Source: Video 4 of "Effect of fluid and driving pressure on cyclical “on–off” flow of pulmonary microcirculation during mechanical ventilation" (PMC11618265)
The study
The authors lavage the lungs of anaesthetised New Zealand White rabbits with saline to model acute respiratory distress syndrome, ventilate them at high or low driving pressure, and film the microcirculation under the lung surface in vivo before and after giving fluid.

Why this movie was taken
It is one of four example clips that differ in driving pressure, fluid status and phase of breathing. This one is low driving pressure (pressure control 15 cmH2O, PEEP 0) after saline loading (central venous pressure 8-10 mmHg), probably at end-expiration. It is a single greyscale view by sidestream dark field imaging through a small opening in the right chest wall, without a fluorescent marker; in this method blood-filled vessels generally look dark. The field contains alveoli and the capillaries around them. Clips were recorded for about 10 s at 30 frames per second, at 1.1 µm per pixel (field about 0.73 x 0.55 mm). No clock or scale bar is visible in the frames seen.

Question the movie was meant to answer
In this condition, what do the alveoli look like, how many of the capillaries carry blood, and how does the blood move in them?

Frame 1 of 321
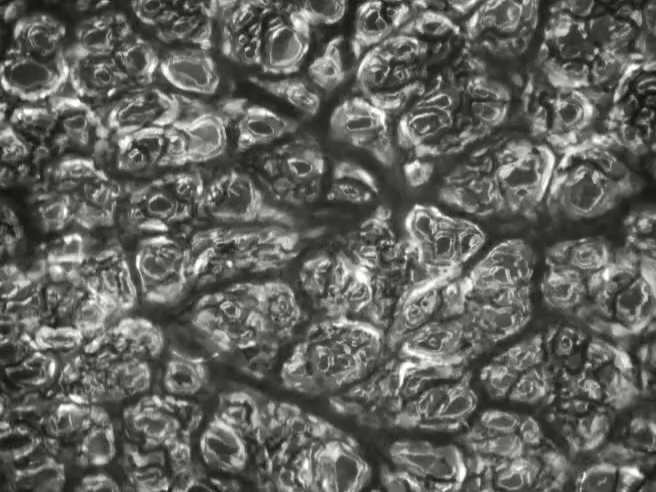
This is the outer surface of a rabbit lung, where air-filled alveoli lie just beneath the pleura and share thin walls packed with capillaries. Arterioles normally feed this mesh and venules drain it, so red cells pass in a near-sheet around each air space and exchange gas across a very thin barrier. Flow there depends on pressure: alveolar gas squeezes the capillaries from outside, while vascular filling holds them open. Saline lavage washes out surfactant, which makes alveoli prone to collapse and flooding. The experiment asks whether low driving pressure plus fluid loading leaves these capillaries perfused.

At this moment many alveoli still seem to hold air, since bright rims, probably light scattered at air–tissue or air–liquid boundaries, outline many rounded spaces. They are small and uneven, roughly 40–90 µm across, and some clusters look crumpled or subdivided. That could be patchy collapse or liquid, or a capillary mesh drawn over the face of a larger alveolus, and it does not by itself tell the phase of breathing. Haemoglobin absorbs the light, so the broad dark branches meeting among the alveoli are probably blood-filled venules or arterioles, about 20–30 µm wide. Finer dark lines cross many alveolar faces, suggesting that numerous capillaries contain blood. A single frame cannot show whether that blood is moving, or which way.

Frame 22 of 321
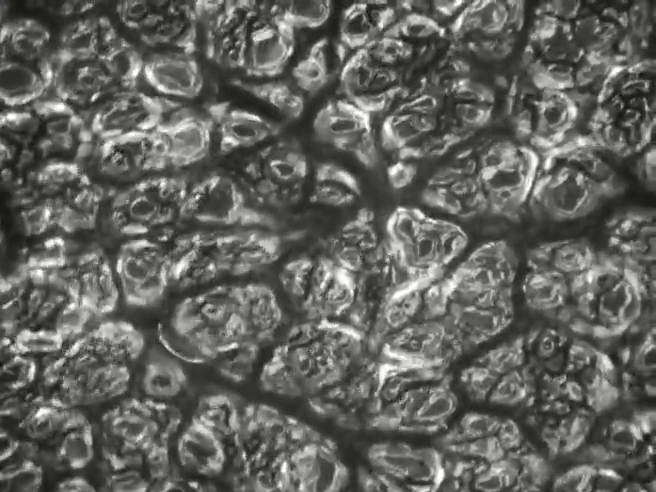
The heart is rocking the lung surface while no breath passes. Over about 0.7 s the alveoli drift some 20 µm one way, and across that drift the whole pleura swings to and fro by 7–9 µm three times, with peaks about a quarter second apart. That is near 250 beats per minute, somewhat faster than the 160–210 reported for anaesthetised New Zealand White rabbits in other work [PMC12537241], and far too fast for a ventilator. The swings are therefore probably transmitted heartbeats. The underlying drift is probably slow settling or movement against the probe. Inflation would have spread the alveoli apart, but the tissue area changes by only about 0.2%.

A curved bright edge about 60 µm long, faint at the start, sharpens beside an alveolar cluster, over the adjoining vessel. It holds its place while the tissue rocks and slides under it, so it is more likely a bubble or fluid edge above the pleura than a meniscus inside an air space.

The large vessels stay dark, so they remain filled. Dark granules on some alveolar faces change their pattern, but I cannot follow any one of them, so direction and speed of blood remain unknown.

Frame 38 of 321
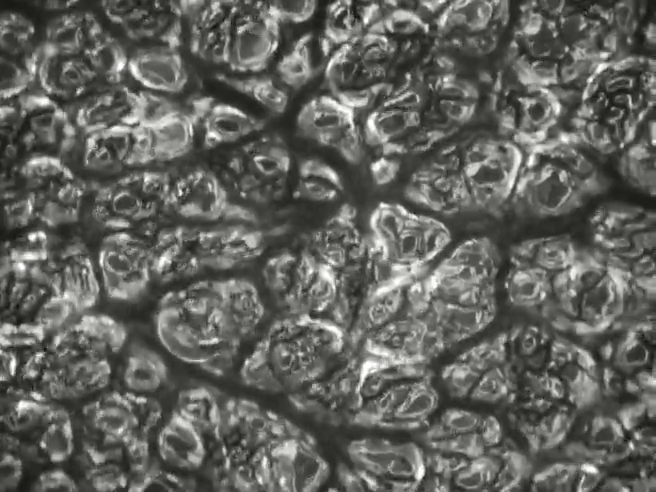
The heartbeat keeps rocking the lung during a breath hold. In about half a second the pleura swings to and fro three more times, by 4–9 µm, while drifting a further 20 µm or so in one direction. Alveoli across the field move together and the tissue area stays within about 0.2%, so air is not detectably entering or leaving them. The regular swings are probably the heart. The one-way drift is a separate motion, probably slow settling of the lung or drift of the probe against it.

The curved bright edge beside the cluster does not travel with the tissue: the alveolus slides beneath it until the arc looks like its rim. This further supports a bubble or fluid edge between pleura and probe.

The larger vessels remain filled. Fine dark lines still cross many alveolar faces, consistent with blood-containing capillaries. The fastest strokes soften the whole image, so grains that appear to shift with each beat are partly motion blur, and red-cell flow cannot be separated from tissue motion.

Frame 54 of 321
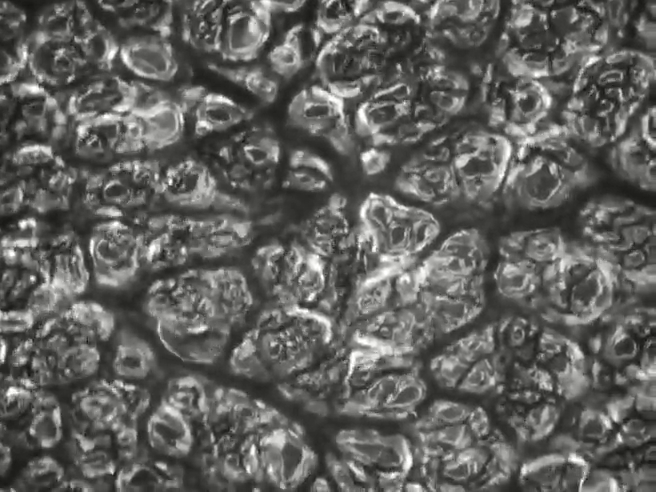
The heart continues to rock the lung while the breath hold goes on. Over about half a second the pleura drifts another 15 µm or so, but backs up twice, by roughly 5–7 µm, with the two reversals about a quarter second apart. They continue the rhythm already seen, which suits a rabbit's heart and not a breath. Tissue area changes by only about 0.3%, so there is no detectable inflation and no further collapse.

The curved edge is again left almost in place while the alveolar cluster slides out from under it, now overlapping the neighbouring vessel. This strengthens the case for a bubble or fluid edge above the pleura.

The broad vessels stay blood-filled. Within several clusters the dark grains rearrange while the walls keep their outline, which would fit red cells shifting through capillaries. However, the image softens with each fast stroke of the beat, and blur or compression could mimic it, so flow remains unproven.

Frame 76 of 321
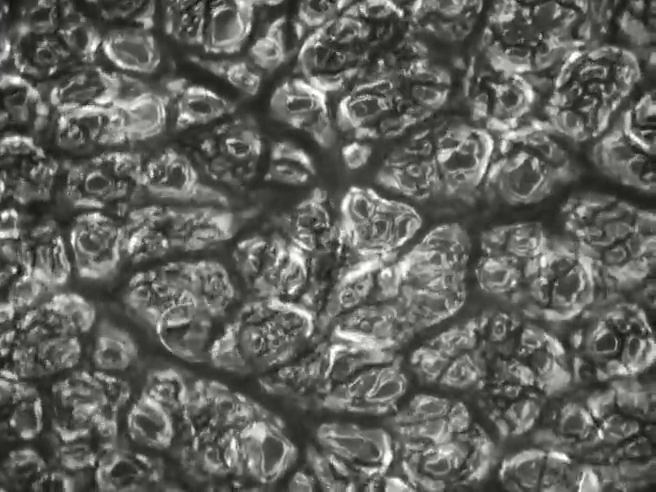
The heartbeat still drives the lung surface, and alveolar volume is still steady. In about 0.7 s the pleura swings back three times, by about 5–8 µm and at the same quarter-second spacing, on top of a drift of roughly 20 µm. Alveoli across the field shift together and the tissue area stays within about 0.2%, with no sign of recruitment or of further collapse. The steady rhythm makes the heart the likely source of the swings, while settling or probe drift probably carries the slow part.

In some clusters a dark mesh around small pale islands, each about 5–10 µm across, travels with the alveolar wall and largely keeps its pattern. This fits a capillary network that stays blood-filled through each beat. It also tempers the suggestion that shifting grains were red cells, because much of the texture is fixed to tissue. The broad vessels stay filled. Fine detail still flickers with the beat, so blood is probably present, but its movement is unproven.

The curved edge again stays behind as the alveoli slide beneath it, supporting a bubble or fluid edge above the pleura.

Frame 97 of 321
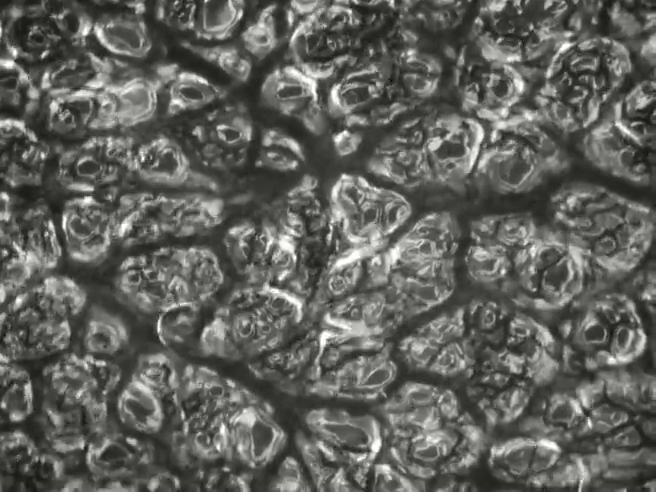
The lung has now gone about 3 s without a breath, much longer than a usual ventilated rabbit's cycle, so it is probably being held for filming, as pig lungs were in a similar study (5–8 s holds) [PMC9861575]. Nothing in the movie reports the airway pressure, so the phase of the hold stays open. Tissue area changes by less than 1%, with no sign of inflation or marked collapse.

The heart keeps rocking the pleura three times in this interval, about a quarter second apart, as the tissue drifts another 18 µm or so. An upstroke and the next downstroke can cancel, so comparing widely spaced moments makes the surface look at rest. The curved edge again stays put, now mostly over the vessel.

The broad vessels stay filled, and forked dark lines still divide several alveolar faces. Venous pressure of 8–10 mmHg is about 11–14 cmH2O. It would easily hold these channels open if alveolar pressure were near zero, but only narrowly, if at all, against an inspiratory pressure of 15 cmH2O. Grain patterns differ after the fast strokes, but blur could cause this, so flow remains unproven.

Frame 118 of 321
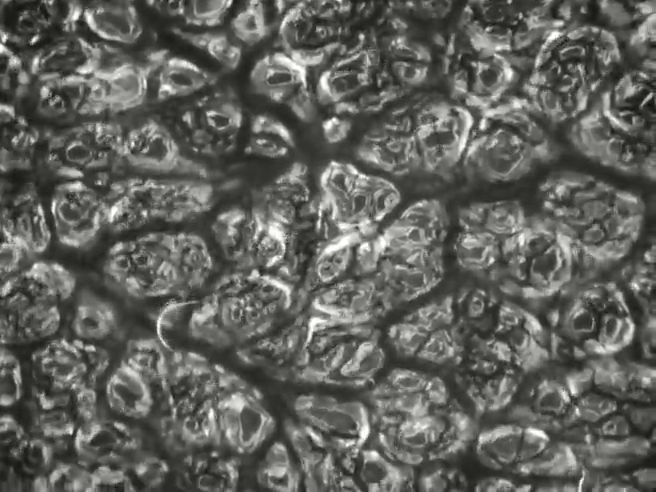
The breath hold continues and the heart keeps nudging the lung. Over about 0.7 s the pleura swings back three times, by 3–5 µm and about a quarter second apart, while drifting roughly 20 µm in one direction. The alveoli move together and the tissue area falls by only about 0.4%, so these weakly supported air spaces neither refill nor lose much gas. The drift itself still fits slow settling or slip against the probe.

Beside the main vessel junction, one cluster carries pale islands in a dark mesh, and the pattern travels almost intact with the alveolus. That persistence fits a capillary net that stays filled around small tissue posts, as expected with raised venous pressure. It shows probable filling, not flow. The broad vessels also stay dark, but their uniform contents offer nothing to track.

The curved edge stays behind and now encloses mostly vessel, which further supports an origin above the pleura.

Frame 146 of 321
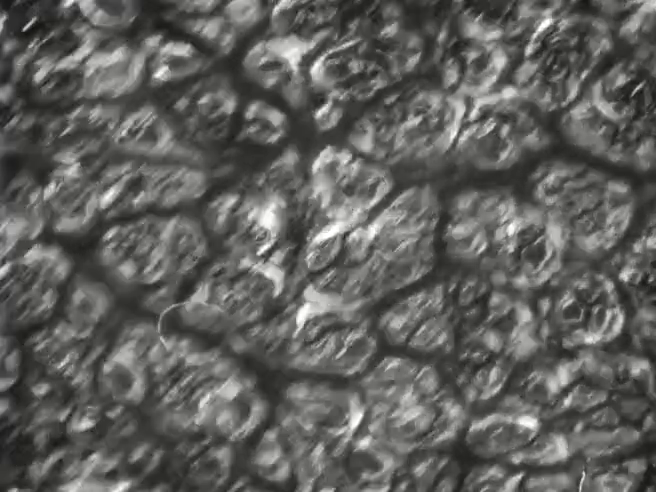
The lung surface breaks its steady rhythm with a sudden jerk. For about 0.9 s the heart rocks the pleura as before, with three full swings of about 7 µm on a slow drift, and the alveoli keep their shapes and capillary texture. Then, in a single frame, much of the surface starts off obliquely, by about 7 µm at the main vessel junction, up to 9 µm on one side of the field and about half that on the other. The tissue area changes by only about 0.3%, so inflation is not evident. The onset of a breath, a tug from deeper lung or a knock of the probe could each explain it, and the unequal motion suggests that the pleura also tilted or sheared.

The parallel streaks on the alveolar faces are motion blur, so they must not be read as streaming red cells. The broad vessels stay dark, showing that the movement did not empty them, but capillary filling cannot be judged here. The curved edge stays sharp and nearly in place while the tissue beneath it smears, strong support for an origin above the pleura.

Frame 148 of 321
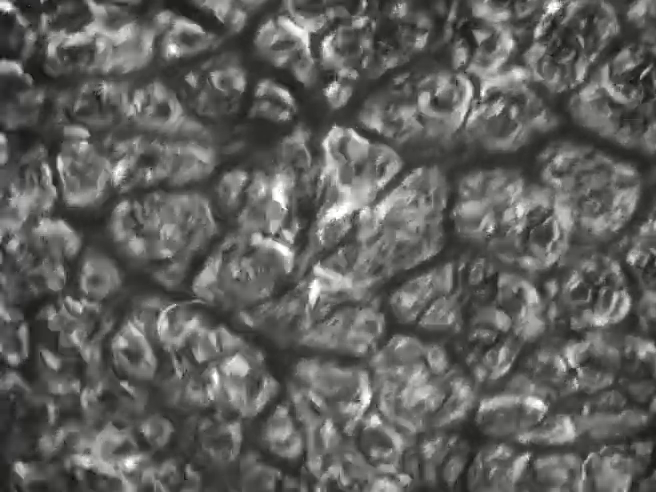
The lung surface is still being thrown, but its alveoli are being carried rather than inflated. In under a tenth of a second they travel another 22–30 µm along a curving oblique path, farther on the side beyond the main vessel junction. Tissue area does not grow; it shrinks by about 0.6%. Gas entering these alveoli should have spread them apart, so the pull probably comes from elsewhere: a breath starting in other parts of the lung, an abrupt tug by the animal or the probe. The stroke is about three times a usual heartbeat swing, so a beat alone is a poor explanation.

The streaks on the alveolar faces lay along this path and are fading as its direction turns, as motion blur would. Fine detail is still smeared, so the clearer bright crescent on one cluster should not be read as alveolar opening.

The broad vessels stay blood-filled. Dark flecks on the alveolar faces cannot be matched across the jerk, so capillary flow remains unproven. The curved edge stays put while new alveoli slide beneath it.

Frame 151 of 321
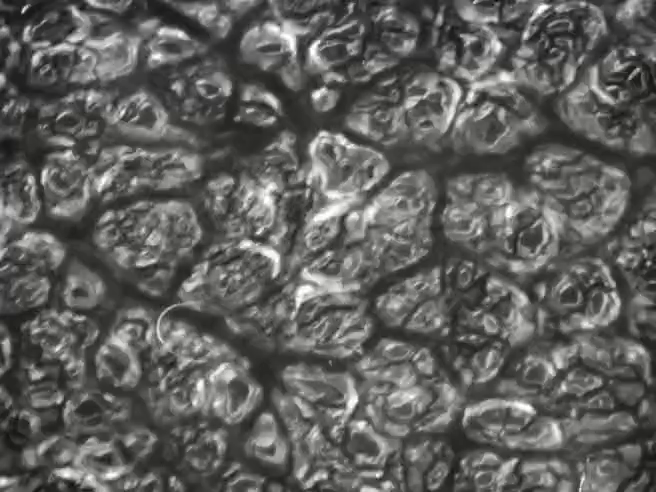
The lung surface now recoils. It slows within two frames, then snaps back by about 15 µm, retracing the sideways part of the jerk and part of the rest; over 0.1 s alveoli shift 12–22 µm, farther on the side that had been thrown farther. The tissue lost about 1% of its area during the throw and regains about 1.4% now, so the alveoli end at nearly their starting spacing. This looks like elastic tissue tilted or sheared and then released, rather than a breath. A net shift of roughly 20 µm remains, so the pleura has also slipped to a new position against the probe.

As the movement ends, a fine branching mesh of dark lines clears again on most alveolar faces. It returns together across the whole field, so it is recovery from blur, not capillary recruitment. The mesh fits widespread filled capillaries, as raised venous pressure would favour, although wall folds in these small alveoli could add similar lines.

The broad vessels remain filled. Capillary flow is still unproven.

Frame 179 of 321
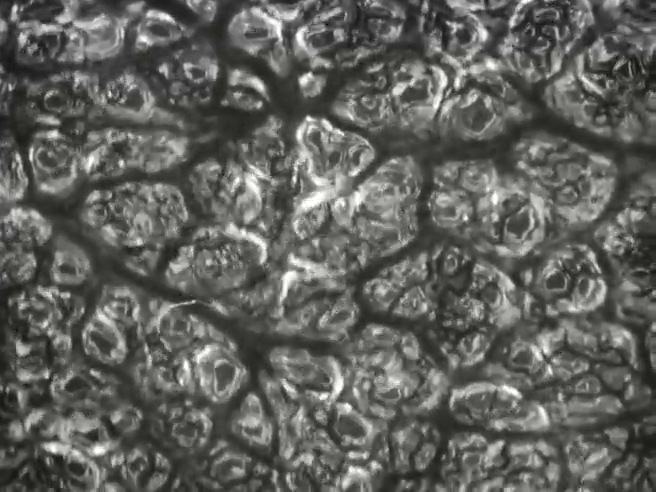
The lung returns to its quiet breath hold, with the heart again setting the rhythm, so the jerk was probably not the start of a breath. The pleura swings back three times in 0.9 s, by about 5–7 µm and about 0.27 s apart, on a drift of some 23 µm, and the interval ends on a quick downstroke. A pressure-controlled inflation should have spread the alveoli in this time, yet the tissue area shrinks slightly, by about 1%. A slip against the probe, a knock or an abrupt tug fits the jerk better.

Between beats, the alveolus capped by the bright crescent carries small pale islands in a dark mesh, which keep their arrangement for about 0.6 s. This fits a capillary bed that stays blood-filled around tissue posts. The mesh softens with the final fast downstroke, probably from blur rather than emptying.

The broad vessels remain filled. No red cell or plasma gap can be followed, so capillary flow is still unproven.

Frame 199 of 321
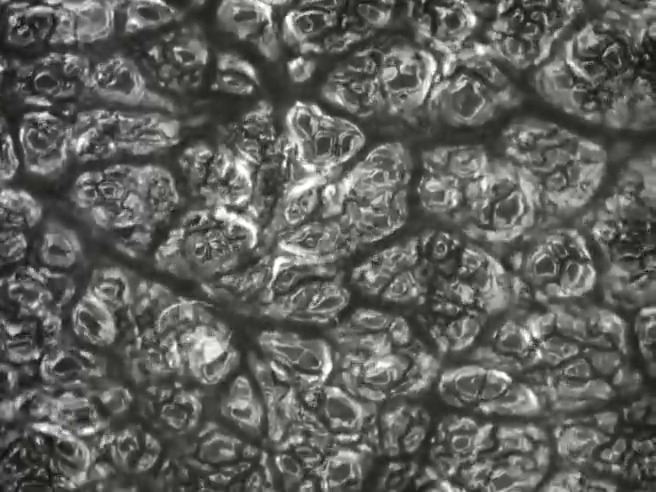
The breath hold continues, and the stop-and-go slide of the lung is mostly the heart. The pleura swings to and fro three times, by about 7–10 µm on each downstroke and about 0.27 s apart, while drifting roughly 20 µm. Tissue area falls by under 1%, so neither gas entry nor marked collapse is evident. The final downstroke arrives in one unblurred jump, which suggests that a moment of recording was skipped, so it says nothing about friction.

The capillary mesh in the crescent-capped alveolus sharpens again within 0.1 s, and its pale islands then keep broadly the same arrangement. This supports blur, not emptying, as the cause of its earlier softening, and fits capillaries that stay filled. Flow is still unproven, and the broad vessels remain filled.

One alveolus brightens as it slides beneath the stationary curved edge. The bubble or fluid above the pleura probably redirects light there, so this need not mean alveolar opening, although an air–liquid surface inside the alveolus remains possible.

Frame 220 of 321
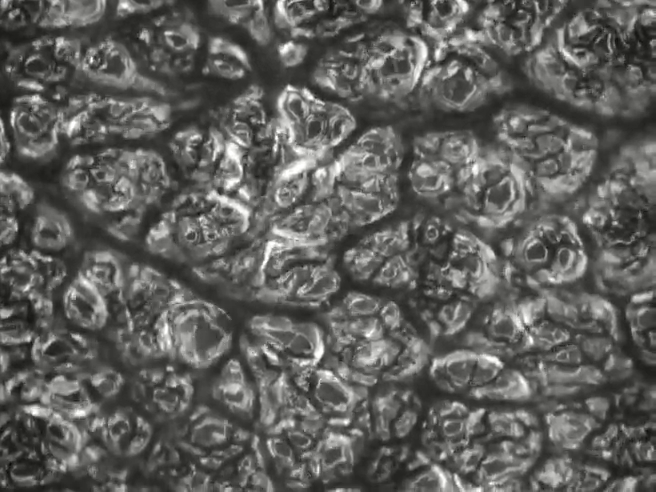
The lung stays in its breath hold, now more than 7 s without a breath, and the heart still rocks it. The pleura drifts roughly 19 µm and interrupts that drift with three backward swings of about 2–4 µm, still about a quarter second apart; what looks like rest is an upstroke of the beat opposing the drift. Tissue area changes by only about 0.2%, so neither gas entry nor further collapse is evident.

The alveolus that brightened beneath the stationary curved edge loses its bright patch as it moves on, while its outline stays nearly the same size. This supports redirected light from fluid or a bubble above the pleura, and weakens the alternative of a stable air–liquid surface inside the alveolus.

In the crescent-capped alveolus, one pale island keeps its place while its neighbours break into finer grains. Red cells shifting in the surrounding capillaries could do this, but the image softens with each fast downstroke, so blur is more likely. Elsewhere, paired pale islands keep their dark borders, which fits capillaries that stay filled. The broad vessels stay filled; flow remains unproven.

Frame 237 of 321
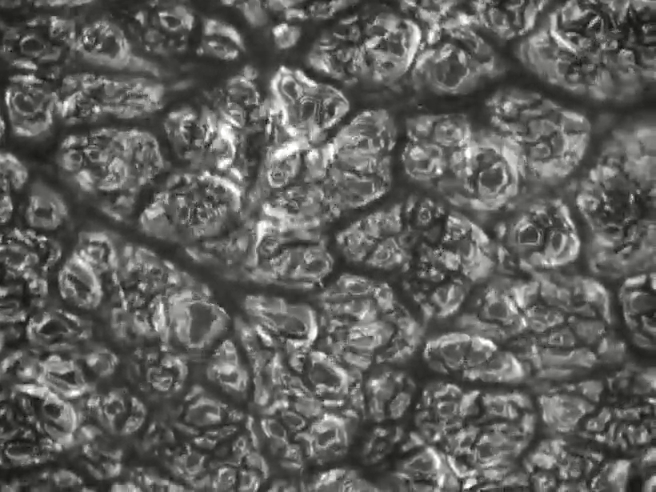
The lung stays in its breath hold, and its heartbeat rhythm falters once. The pleura makes an ordinary swing, falls back about 9 µm, and then stays almost still for about 0.15 s when the next return swing was due. It falls a further 11 µm at the end, leaving a net shift of about 21 µm. The two falls are about a quarter second apart, as two beats would be, so the heart probably did beat and something else, such as the probe or deeper lung, may have cancelled the recoil. An irregular beat cannot be excluded.

Tissue area falls by only about 0.6%, so no gas entry or marked collapse is evident.

In the crescent-capped alveolus, pale islands survive the first fall but break into dark grains with the second, exactly when the whole image is most blurred. That timing favours blur over red-cell movement. Elsewhere, an alveolus with two rounded islands keeps its dark borders throughout, fitting capillaries that stay filled. The broad vessels stay filled; flow remains unproven.

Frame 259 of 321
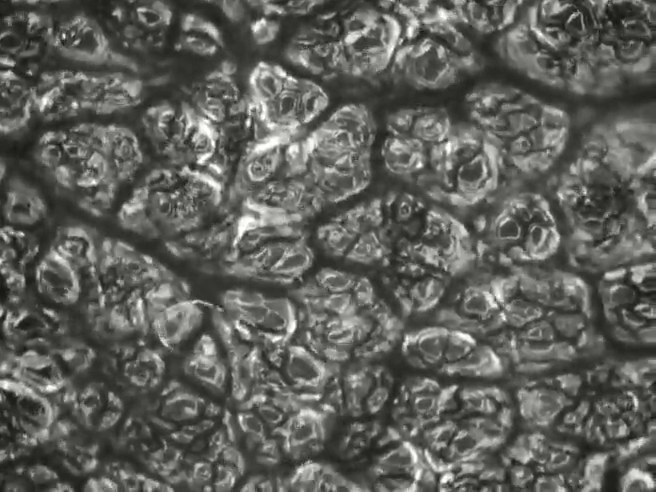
The lung stays in its breath hold, now more than 8 s long, and the tissue area is steady to within about 0.3%. Alveoli therefore neither fill nor collapse detectably here, probably because neighbouring alveoli tether one another through shared walls and trapped gas or liquid supports others.

The heart has resumed its regular rocking. The pleura swings back three times, by about 3–5 µm and a little over a quarter second apart, while drifting another 24 µm or so. The drift now runs mostly across the direction of the swings, which supports two separate causes: the beat for the swings, settling or probe drift for the slide.

In the crescent-capped alveolus, pale islands reappear and then break up again. An alveolus passing beneath the stationary curved edge also darkens and brightens repeatedly without changing size. Such reversals fit changing optics better than capillary filling or alveolar opening.

Dark borders persist around the paired islands elsewhere, and the broad vessels stay dark, consistent with sustained blood filling. Flow remains unproven.

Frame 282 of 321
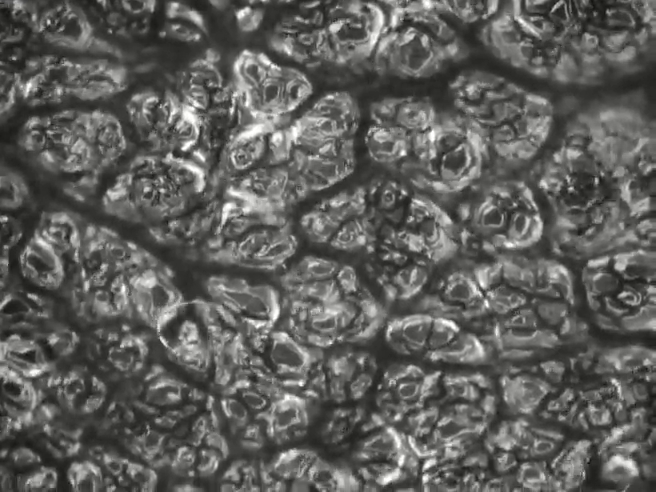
The breath hold passes 9 s with alveolar volume still nearly steady, since the tissue area falls by under 1%. The heart again rocks the pleura three times, by about 2–4 µm on each return and about a quarter second apart, as the surface drifts another 23 µm or so. The drift fits settling or slip against the probe; the swings fit the heart.

The alveolus with paired islands keeps its dark borders intact throughout. Each island is about 20–25 µm wide, wider than the few micrometres usual between capillaries in the denser septal mesh. The borders could be capillaries of a sparser network facing the pleura, but septa or folds are possible, so I should be more cautious in using them as evidence of filling.

In the crescent-capped alveolus, grains coalesce into islands again, another reversible, probably optical change. The alveolus beneath the stationary curved edge brightens, dims and moves out while vessel tissue takes its place. The broad vessels stay filled; flow remains unproven.

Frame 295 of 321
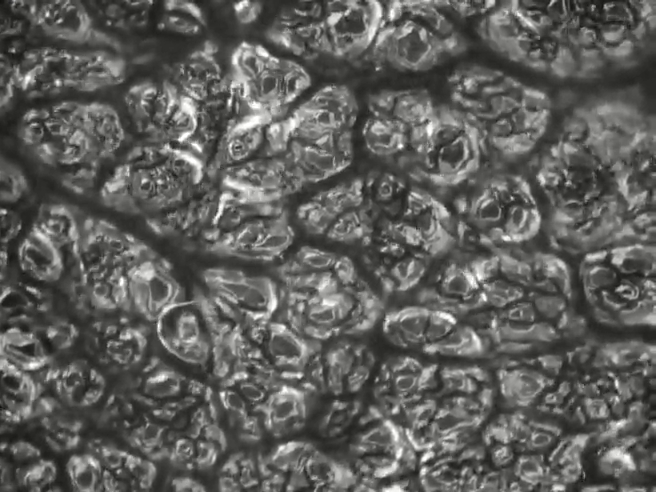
The lung remains in its breath hold, now almost 10 s long, and the tissue area stays within about 0.3%. The heart rocks it through about one and a half cycles: the pleura rises slightly, falls some 12 µm and begins to rise again, leaving a net shift of only 8 µm. The smallness of that shift partly reflects where in the beat the interval begins and ends.

The curved edge now looks like a nearly closed ring, about 55 by 65 µm, with a dark band inside and a pale centre. Its upper margin stays fixed while the alveolus next to it and the pale centre shift with the tissue. This fits a small bubble or droplet above the pleura, with lung seen through it, although part of the lower rim may belong to an underlying alveolus.

In the crescent-capped alveolus, the pale islands broadly keep their arrangement through the slow movement, consistent with a filled capillary mesh. The broad vessels remain filled; flow is still unproven.

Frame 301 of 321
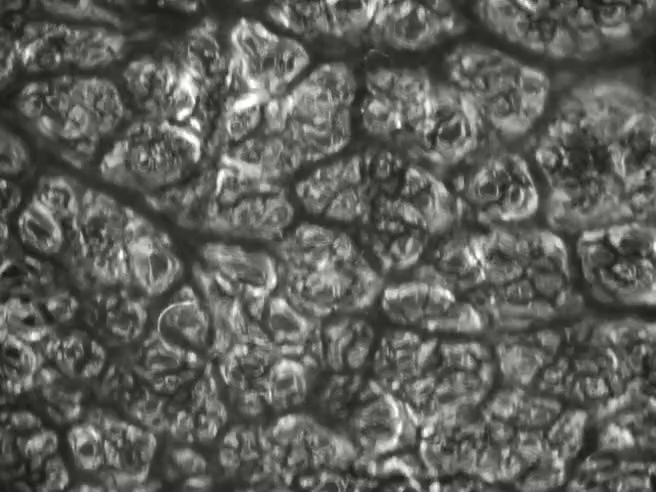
The lung surface jerks again, but its alveoli are carried without inflation. The pleura jumps about 15 µm within one frame, loses its heartbeat swing and appears almost motionless for about 0.13 s, then moves roughly 10 µm more in the next frame, the same way. Alveoli on the side beyond the oblique vessel travel somewhat farther, around 30 µm against 20–25 µm opposite, and the tissue area shrinks by about 1.5%, which suggests shear or compression rather than gas entry. Slip against the probe or a tug from deeper lung could do this. The first jump is unblurred, so a moment of recording was probably skipped there; the second is blurred and happened in view.

The fine streaks now on alveolar faces follow the slide, so they are motion blur, not streaming red cells. The broad vessels stay filled, while capillary flow remains unproven.

Through the first jump the curved edge keeps its whole ring in place, lower rim included, while the tissue shifts beneath it. The ring is therefore a single object above the pleura, most likely a bubble or droplet; its lower rim fades only with the second, blurred jump.

